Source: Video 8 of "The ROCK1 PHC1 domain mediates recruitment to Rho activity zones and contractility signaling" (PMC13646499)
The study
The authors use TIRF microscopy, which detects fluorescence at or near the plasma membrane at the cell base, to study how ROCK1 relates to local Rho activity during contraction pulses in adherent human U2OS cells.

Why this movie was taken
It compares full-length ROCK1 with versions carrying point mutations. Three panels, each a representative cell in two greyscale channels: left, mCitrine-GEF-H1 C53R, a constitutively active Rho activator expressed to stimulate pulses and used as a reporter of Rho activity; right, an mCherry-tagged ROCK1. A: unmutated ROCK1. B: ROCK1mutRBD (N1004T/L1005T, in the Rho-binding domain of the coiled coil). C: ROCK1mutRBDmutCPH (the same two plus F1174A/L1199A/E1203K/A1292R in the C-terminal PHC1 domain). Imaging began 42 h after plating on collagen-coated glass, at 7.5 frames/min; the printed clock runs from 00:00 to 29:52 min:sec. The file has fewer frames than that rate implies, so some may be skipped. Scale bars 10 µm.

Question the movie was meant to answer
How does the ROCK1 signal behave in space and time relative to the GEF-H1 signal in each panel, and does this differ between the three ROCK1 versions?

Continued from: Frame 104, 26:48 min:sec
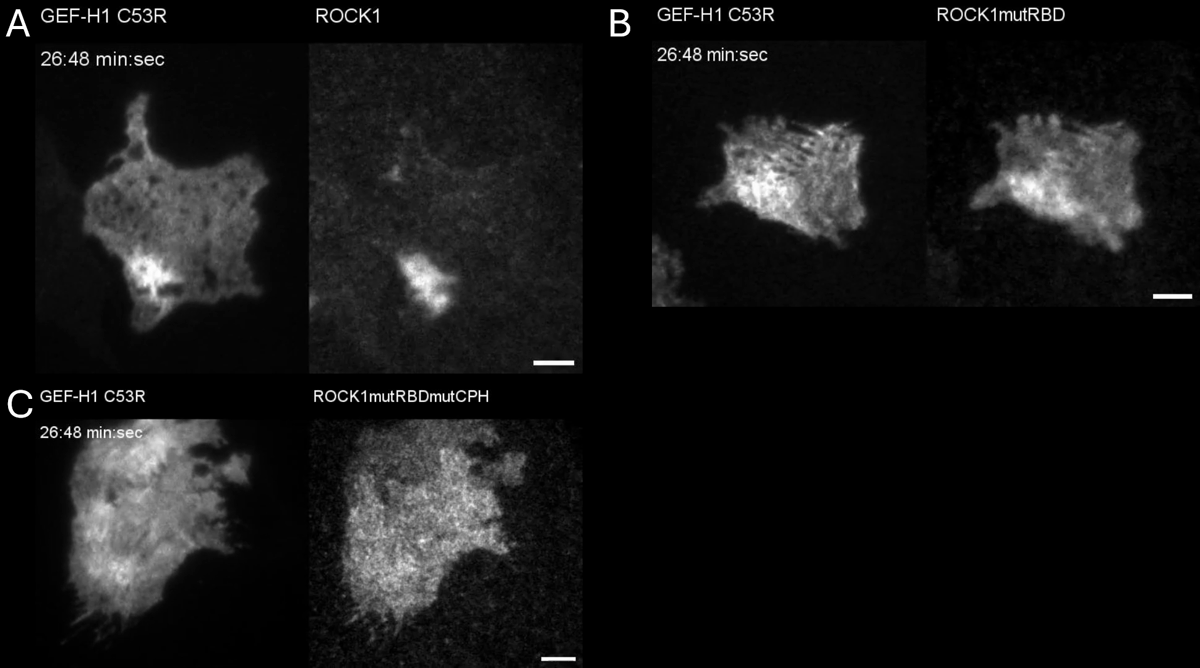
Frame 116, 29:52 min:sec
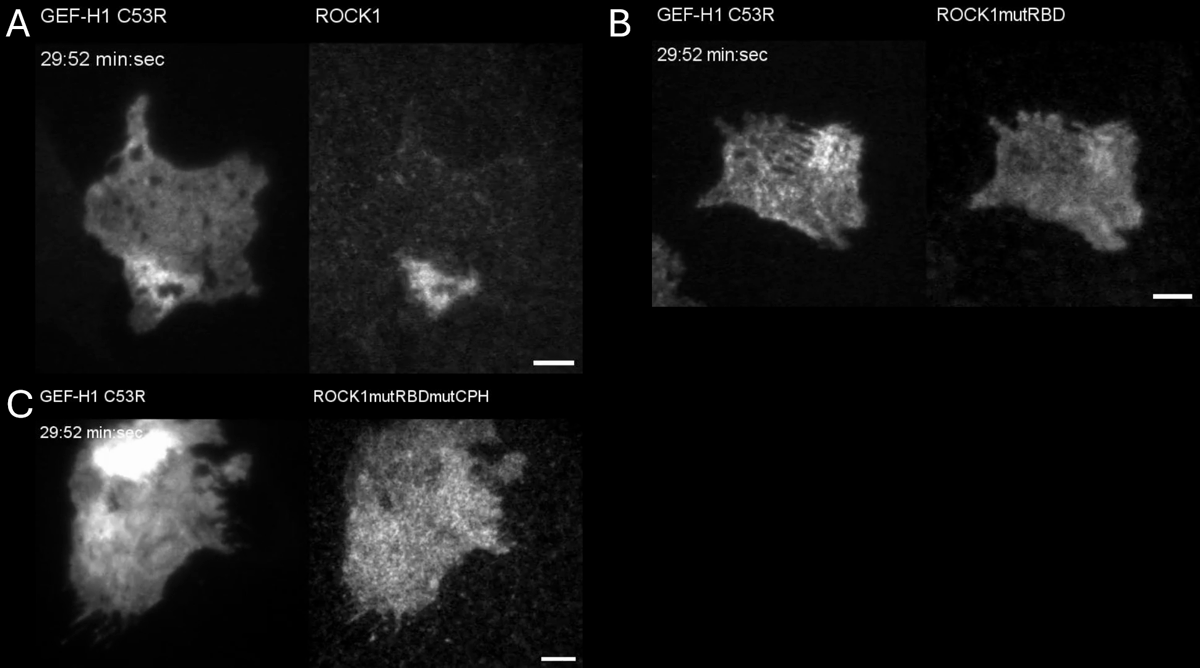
The unmutated cell completes another cycle on its lower-left edge, and ROCK1 leaves and returns with the Rho signal. Both proteins are still strong at 27:20, but by 27:52 GEF-H1 is nearly gone while ROCK1 lingers as a shrinking patch. Each keeps a small corner focus through 28:56; from there both regrow by 29:28 and spread along the edge by 29:52, about three minutes after the last pulse. A leftover focus can therefore seed a restart, even if it is not required. The neighbour's ROCK1 pulses separately around 28:24.

ROCK1mutRBD follows its wave from the lower margin toward the right side, forms a brief small focus at 28:24, then gathers modestly with GEF-H1 near the upper right corner by 29:28.

In the third cell, very intense GEF-H1 beyond the border again raises the double mutant's dim signal and blurs its border, and GEF-H1 inside the mutant-rich area carries a rise of under a tenth. Overall, the RBD mutation alone leaves clear but weaker Rho-linked targeting, whereas adding the PHC1 mutations removes most recruitment and leaves a faint trace in step with GEF-H1.

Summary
GEF-H1 loads Rho with GTP, active Rho recruits more GEF-H1 and engages ROCK1, and delayed inhibition through myosin, known from other work (PMC7710677), probably ends each pulse. In the unmutated cell, pulses recur for 30 minutes. The lower-left edge peaks near 03:36, 06:32, 10:48, 14:00, 16:32, 19:28, 23:12 and 26:48, two and a half to four and a quarter minutes apart, and fires again by 29:52. Pulses also spread between the protrusion base and the inner site, in either direction (inward at 03:36 and 08:08, reversed and merging at 12:08). ROCK1 assembles and disperses with each pulse, usually within tens of seconds. ROCK1mutRBD also joins repeated pulses sweeping its cell, such as those at 01:00, 08:40, 14:48, 20:16 and 26:32, over a substantial even signal. The double mutant looks even, but it brightens by roughly 5–15% in step with GEF-H1 pulses in the area where it is abundant (07:04, 10:00, 12:40, 21:04). Beyond its border, intense pulses (19:12, 29:52) raise its dim signal.

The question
The movie answers this partly: the pattern is clear, but each version is shown in one cell. Unmutated ROCK1 closely follows GEF-H1 in space and time. At the strongest local pulses it roughly doubles, ROCK1mutRBD gains about 40%, and the double mutant gains under 10%, although its GEF-H1 pulses are also weaker. Scaled to the GEF-H1 change, the order is the same, so an intact RBD is not required, and PHC1 probably supplies most of the remaining targeting. The double mutant's trace is unlikely to be only leakage between channels: inside the cell it scales with the amount of mutant, and soluble mCherry in another movie of this study shows none. It could be residual binding or dimerisation with endogenous ROCK1 (ROCK2 is a constitutive dimer, PMC4686654). No PHC1-only mutant is shown here; in a companion movie, ROCK1 with only the PHC1 mutations still joins pulses, so neither domain alone seems essential. Unequal pulses, expression and display contrast prevent comparing affinities.

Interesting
1. Unmutated ROCK1 typically outlasts GEF-H1 as a pulse falls, by several seconds on average and more at some sites (20:48), whereas ROCK1mutRBD tends to leave a few seconds before GEF-H1 (09:44, 11:20, 20:32). An intact RBD may prolong retention. Confidence is moderate: one cell each, sampled every 16 s. On arrival the proteins are nearly synchronous, with ROCK1 apparently first at 03:04 and GEF-H1 first at 10:16 and 21:04. Full-rate imaging of many cells with an independent Rho sensor would test this.

2. The lower-left edge keeps its rhythm although a brief, local pulse intervenes at 21:04–21:52: the full pulses on either side peak 3 min 44 s apart. A small pulse may leave little inhibition behind. I am fairly confident of the rhythm, less of the cause. Optogenetic Rho pulses of graded strength, followed by a second stimulus, would measure recovery.

3. GEF-H1 is intense at the protrusion tip with only faintly raised ROCK1 (00:00, 04:40), and both then decline. This may be GEF-H1 held largely independently of active Rho, or simply local membrane geometry. Confidence is low. A membrane marker and Rho sensor, with Rho inhibition, would separate these.

